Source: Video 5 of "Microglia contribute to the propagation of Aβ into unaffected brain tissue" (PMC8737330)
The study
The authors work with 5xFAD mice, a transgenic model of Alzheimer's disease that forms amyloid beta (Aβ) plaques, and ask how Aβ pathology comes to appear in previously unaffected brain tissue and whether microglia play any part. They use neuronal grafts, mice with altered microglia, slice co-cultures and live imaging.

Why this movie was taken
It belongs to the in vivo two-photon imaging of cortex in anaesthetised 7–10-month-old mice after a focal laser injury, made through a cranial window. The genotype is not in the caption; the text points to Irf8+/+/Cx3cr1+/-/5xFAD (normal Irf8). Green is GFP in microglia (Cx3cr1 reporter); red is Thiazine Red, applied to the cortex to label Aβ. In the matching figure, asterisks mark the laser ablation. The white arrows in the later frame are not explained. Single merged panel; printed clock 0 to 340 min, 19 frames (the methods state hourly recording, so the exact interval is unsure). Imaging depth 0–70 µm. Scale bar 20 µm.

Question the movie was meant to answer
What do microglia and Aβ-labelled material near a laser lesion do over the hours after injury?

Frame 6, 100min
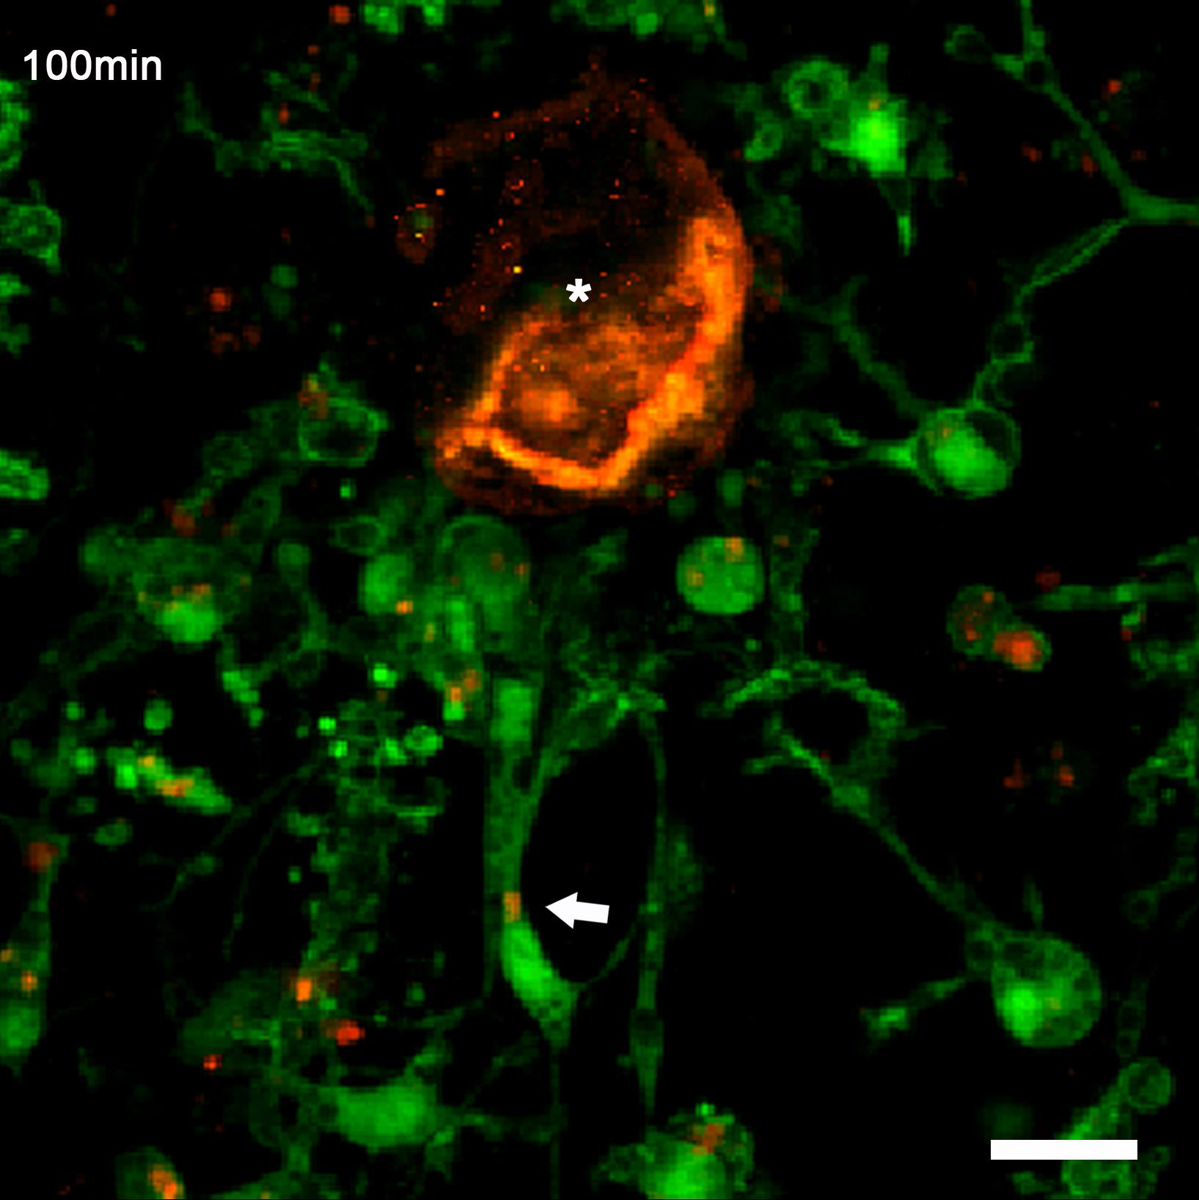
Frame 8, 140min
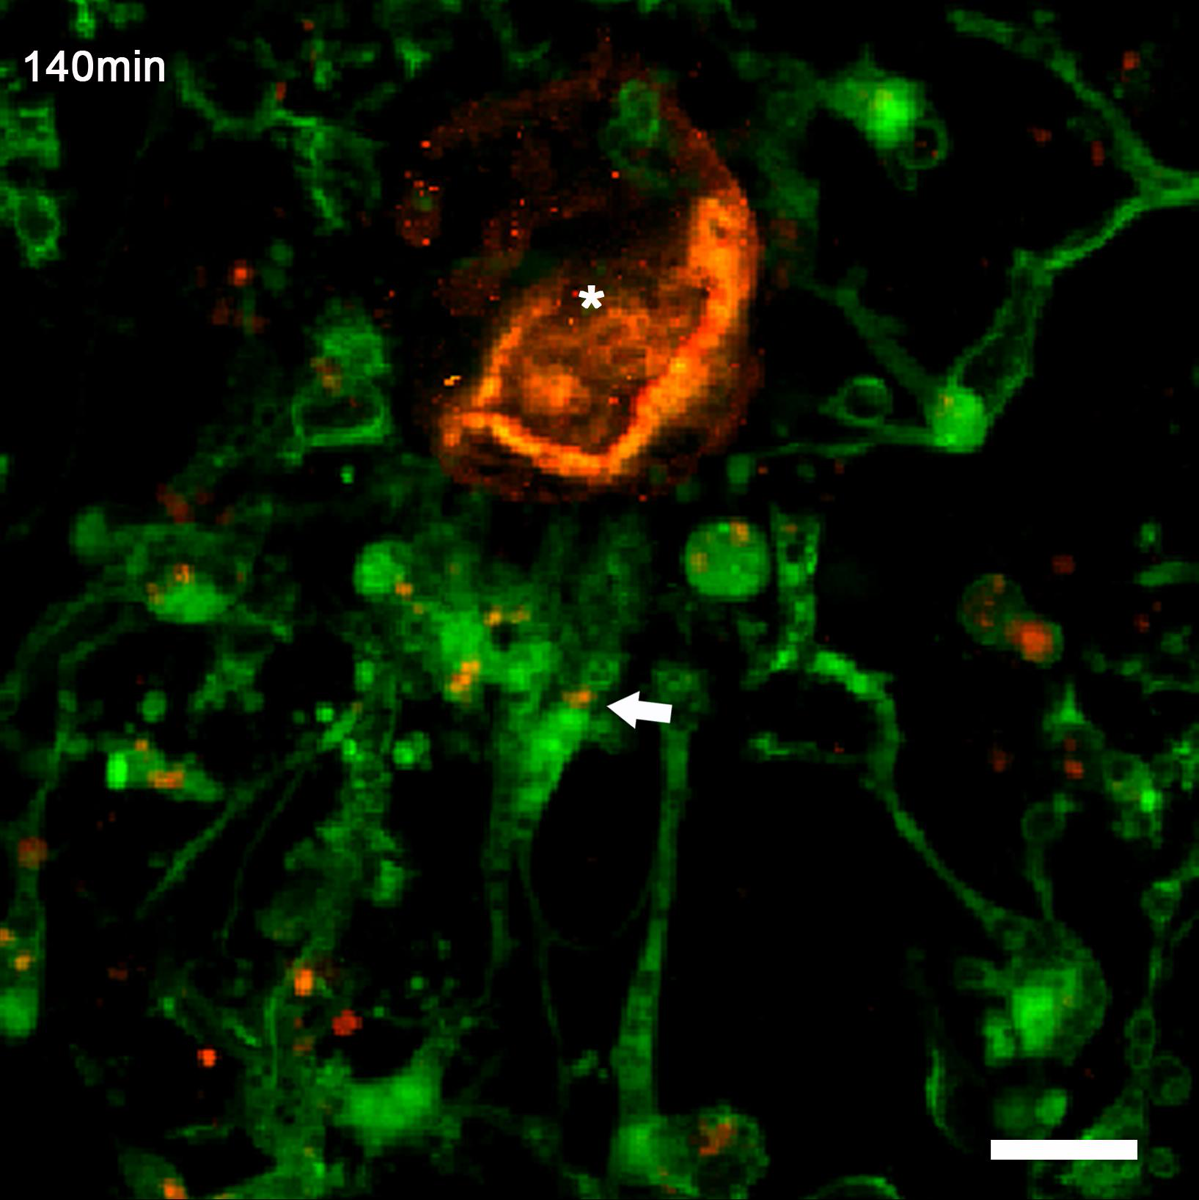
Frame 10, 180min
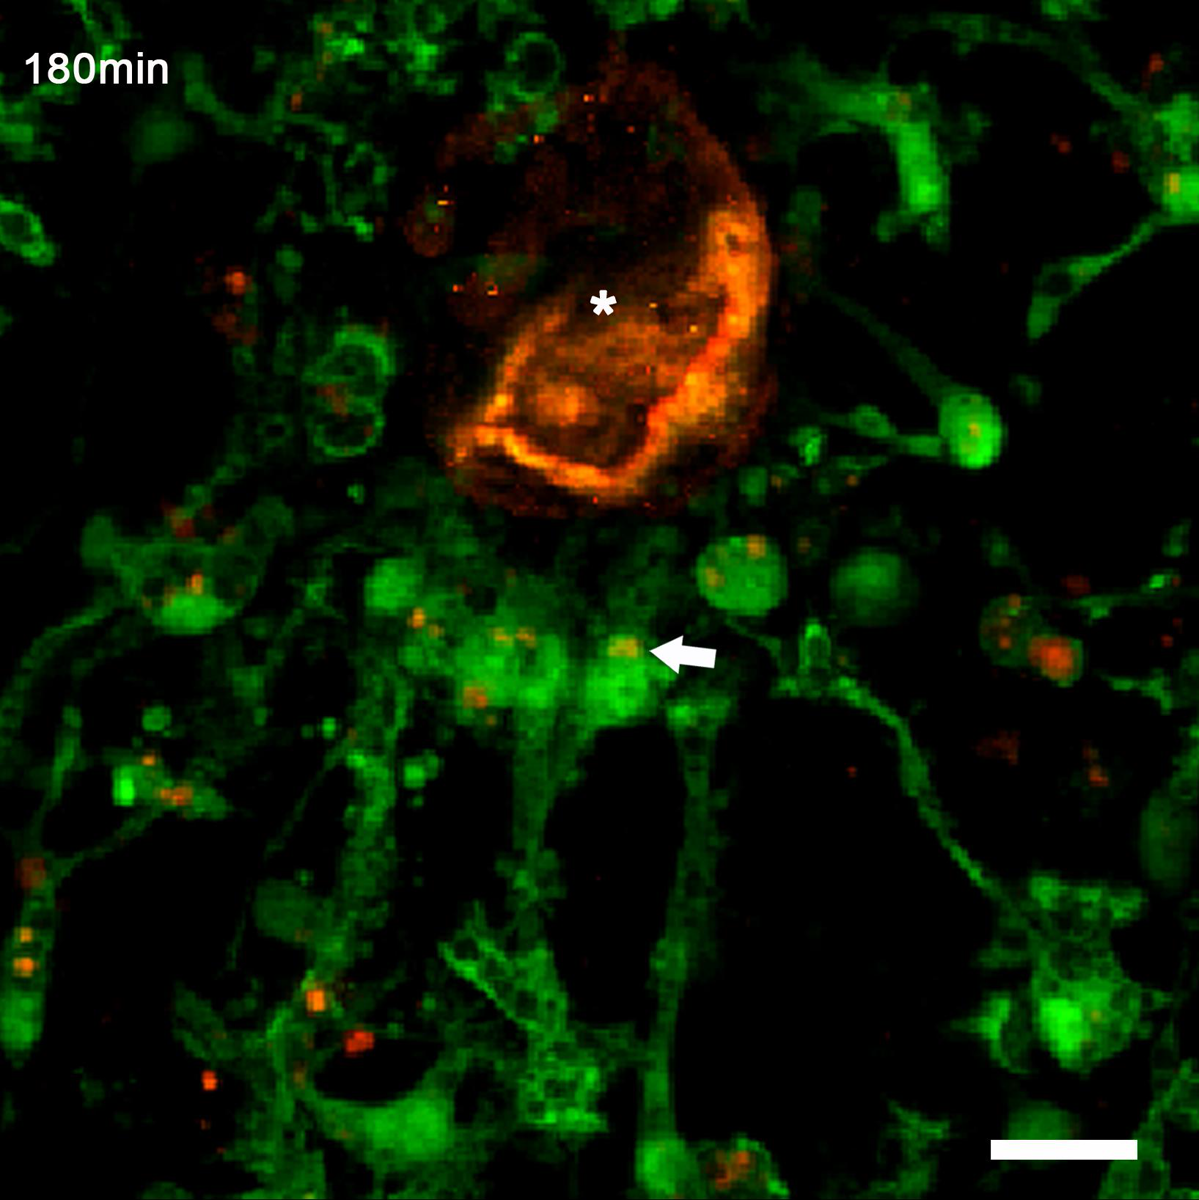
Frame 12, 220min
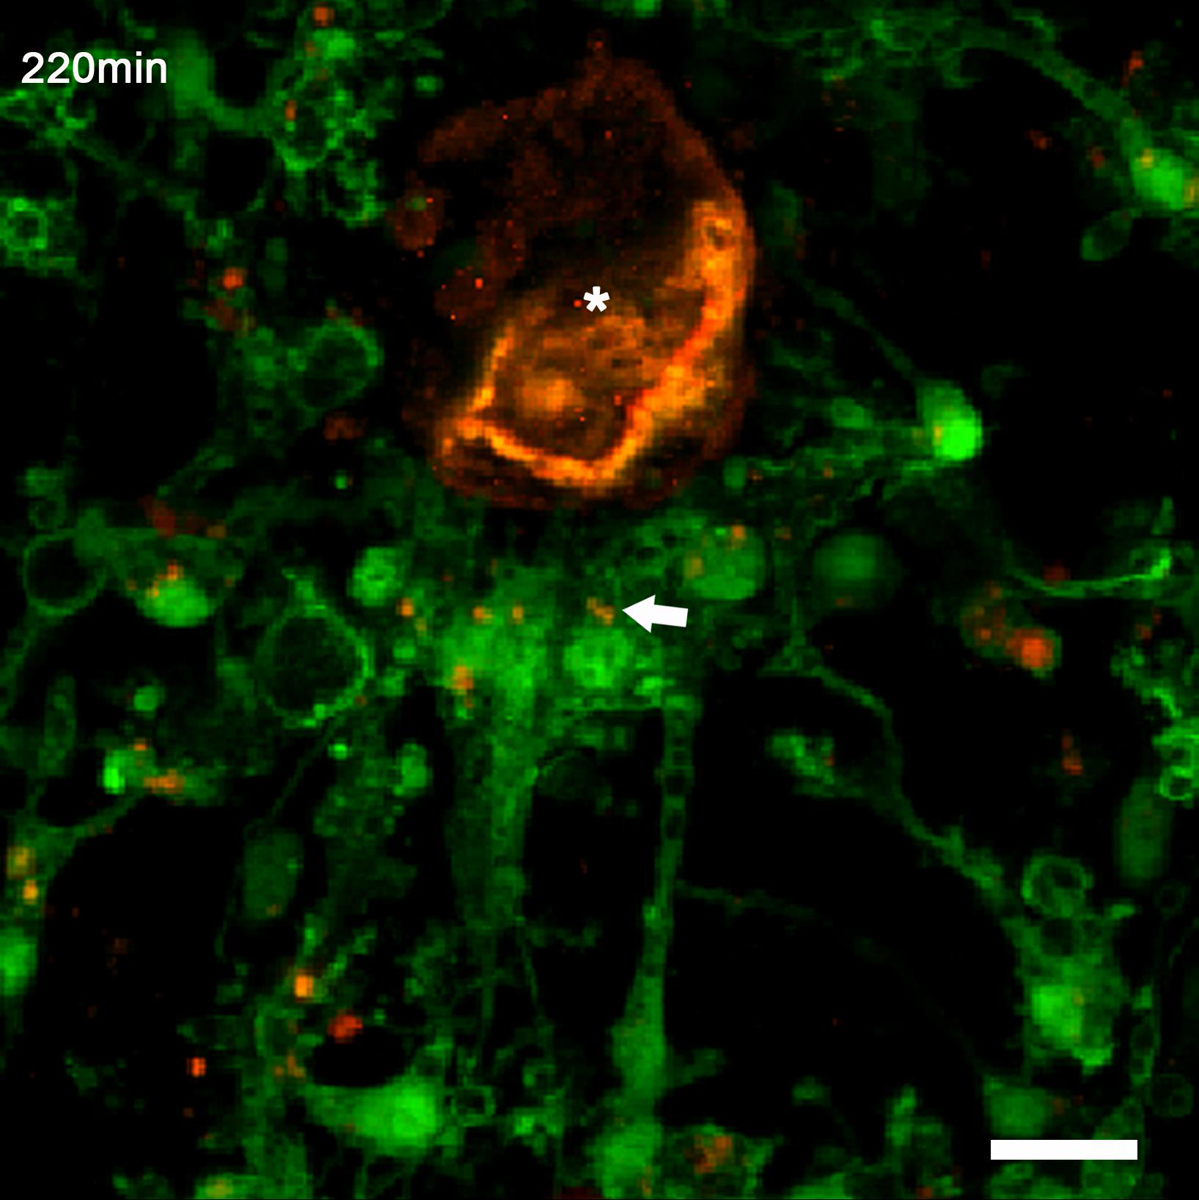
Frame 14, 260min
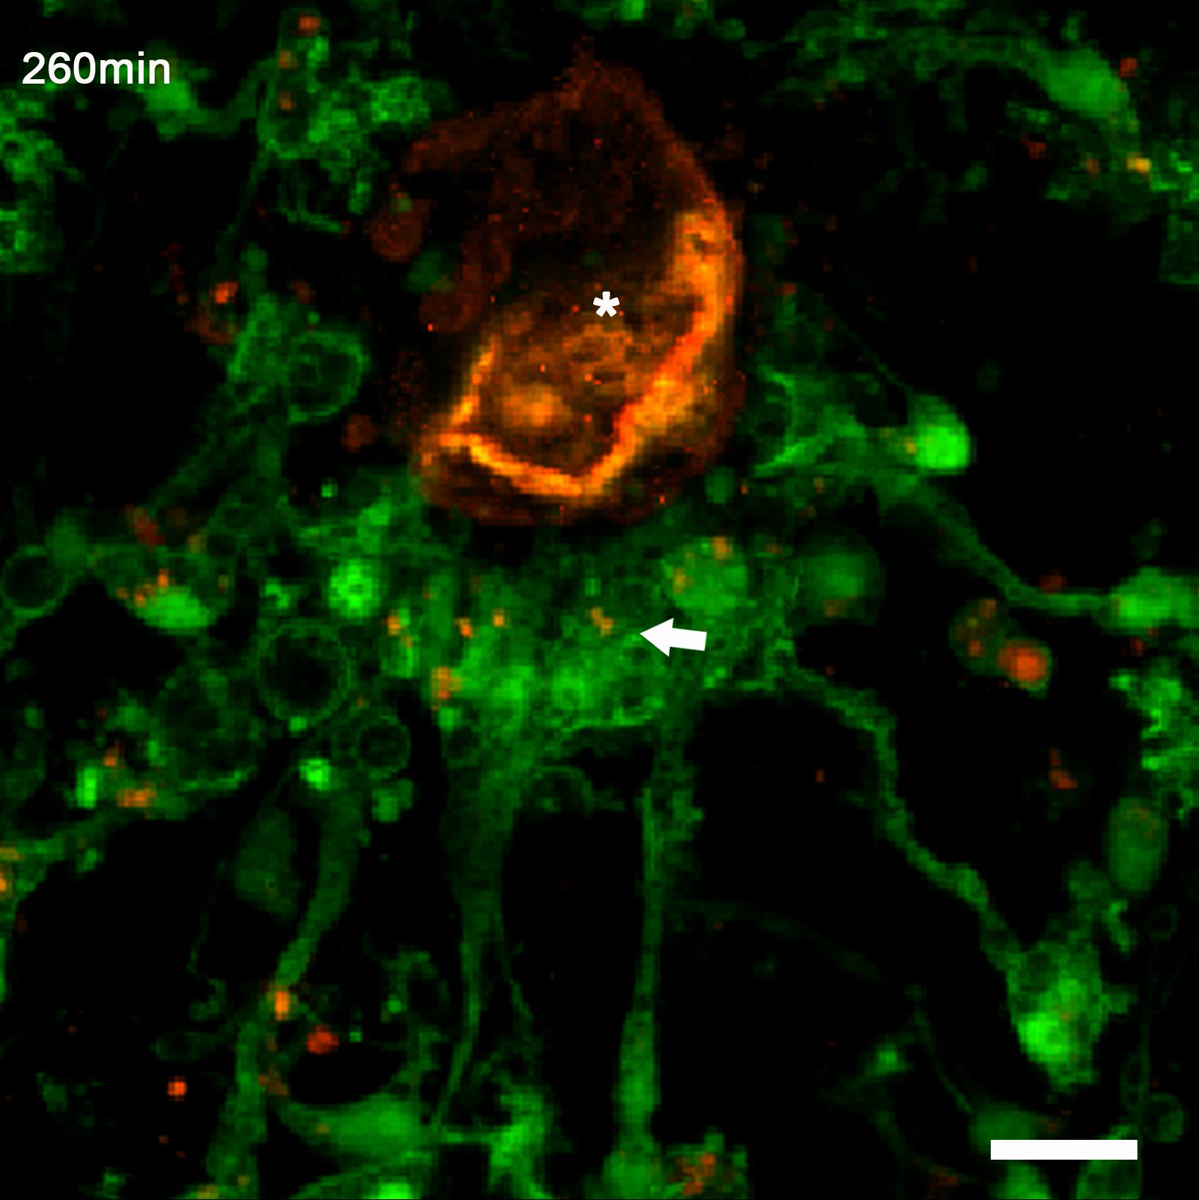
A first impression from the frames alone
One microglia keeps a long process aimed at the cluster for hours before its soma follows. Seen: the process is present from about 80 min, partly withdraws around 180 min and re-forms. The soma stays near its place until 300 min, then rounds, tapers and advances about 13 µm by 340 min, while neighbours with similar early exposure had migrated hours before. Inference: the cell may integrate the signal up to a commitment threshold, or it may respond to a second, later cue from the gathered microglia rather than to the first damage signal. The late start of the second carrier in the same period makes a second wave worth testing.

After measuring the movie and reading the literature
One microglia's arm arrives hours before its body
After a small laser injury in a mouse cortex, one microglia kept a long arm pointed at the cells beside the wound for about four hours before its body began to follow; this order is already known, and nothing here shows a second signal.

What is untested comes first: no start-time population, no distance test and no blocking experiment exists here, so the movie cannot tell a second cue from an internal threshold or a chance wait.

What is seen concerns one cell. A microglia to the lower right of the lesion keeps a long process aimed at the cluster from about 80 min to the end. The reported withdrawal at 180 min is not there; remodelling comes at 220-240 min. Continuity rests on inspection, because my automatic reach measure failed on the curved process.

Against two static neighbours, the soma slips back about 5 µm by 200-260 min, then advances 12.4-12.6 µm between 300 and 340 min, about 9 µm beyond where it stood at 20 min. Landmark jitter is under 1 µm, so this is not drift. The film ends before arrival; frame 19 repeats frame 18.

Of four cells in two movies with a legible lesion-directed process and a trackable soma, two followed it late (this cell and the Video 6 carrier) and two had not by the end. A long process thus does not guarantee migration in this time. The carrier also crept before its fast phase, a less clean wait.

Some evidence leans the other way. Three rough tracks of other Video 5 cells also step at 300-340 min, as synchrony would. Their identities are unverified, one goes away from the lesion and one was moving earlier, so I neither count nor dismiss them. Other cells moved at about 40-160 and 240 min. Fewer side arms just before the move looked suggestive, but the cell was nearly as simple at 120 min without moving, and my side-arm score was invalid.

The paper's Fig. 3 shows processes radiating at 3-6 h and most of the rise in microglia number after 6 h; Fig. 2 covers 30 min; neither, nor the supplement, measures this lag.

The order is already published: after laser microhaemorrhage microglia extend processes, thicken them, and the soma catches up, later for farther cells. A 2026 laser-lesion study agrees, with one migration peak, although it says sessile cells lack a leading process, unlike the two holders here. What remains new is fine timing in one cell, including a final step of about 19 µm/h, above published averages. I put ordinary stepwise migration at 75% and a second cue at 10%.

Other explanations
(1) Late second cue from gathered microglia: 0 tests of any cue. For: the focal cell and the second carrier both move late, and three unverified tracks step in the same window. Against: the top cell and the top-right cell changed or moved earlier (about 160 and 240 min) and the first carriers by 40-160 min. Not excluded; about 10%.
(2) Intrinsic commitment threshold: cannot be separated from chance waiting times; about 5%.
(3) Competing local work: side arms and round engulfment-like cups at 40-60 and 140-280 min, nearly unipolar at 300 min. Against: nearly unipolar at 120 min without moving; side-arm score 0.00 at both 100 and 300 min, and the same ring also reads 0.00 for the lesion side at 140 and 320 min although the process is visible, so the score is invalid. About 7%.
(4) Drift, focus or projection artefact, or passive pulling: two landmarks agree within 0.5 µm on the final advance; depth movement cannot be seen in a projection; about 3%.

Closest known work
Nearest: PMC6019563 (opened): laser microhaemorrhage, Cx3cr1-GFP; 'stereotypical temporal sequence' of process extension, thickening, then soma moving along it and catching up; farther cells begin later. Same: the observed order and delay. Differs: no amyloid, slower average speed. Left as new: only the 20-min detail of one cell (about 4 h hold, 5 µm slip back, fast step).
PMC13476746 (opened): laser lesion; leading process formed while others retract, process extension before soma migration, soma movement hours later, migrating fraction rising to one peak at 21 h, 74% of cells staying. Differs: 4-6 h sampling, no amyloid, sessile cells said to lack a leading process.
PMC10629543 (opened by keyword): subset of microglia mobile, more after microbleed (abstract); no process-to-soma timing found.
PMC3398896 (keyword search): no match.

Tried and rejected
Straight-axis kymograph reach: fails because the process curves. Ring score for side arms: misses the visible main process in some frames, so invalid. Whole-field registration on the lesion: replaced by local landmarks because lesion signal changes. Automated tracks of other Video 5 cells and the Video 6 carrier can swap identity; their shared late steps were not verified. Search for relay or second-wave recruitment of microglia: no direct match.

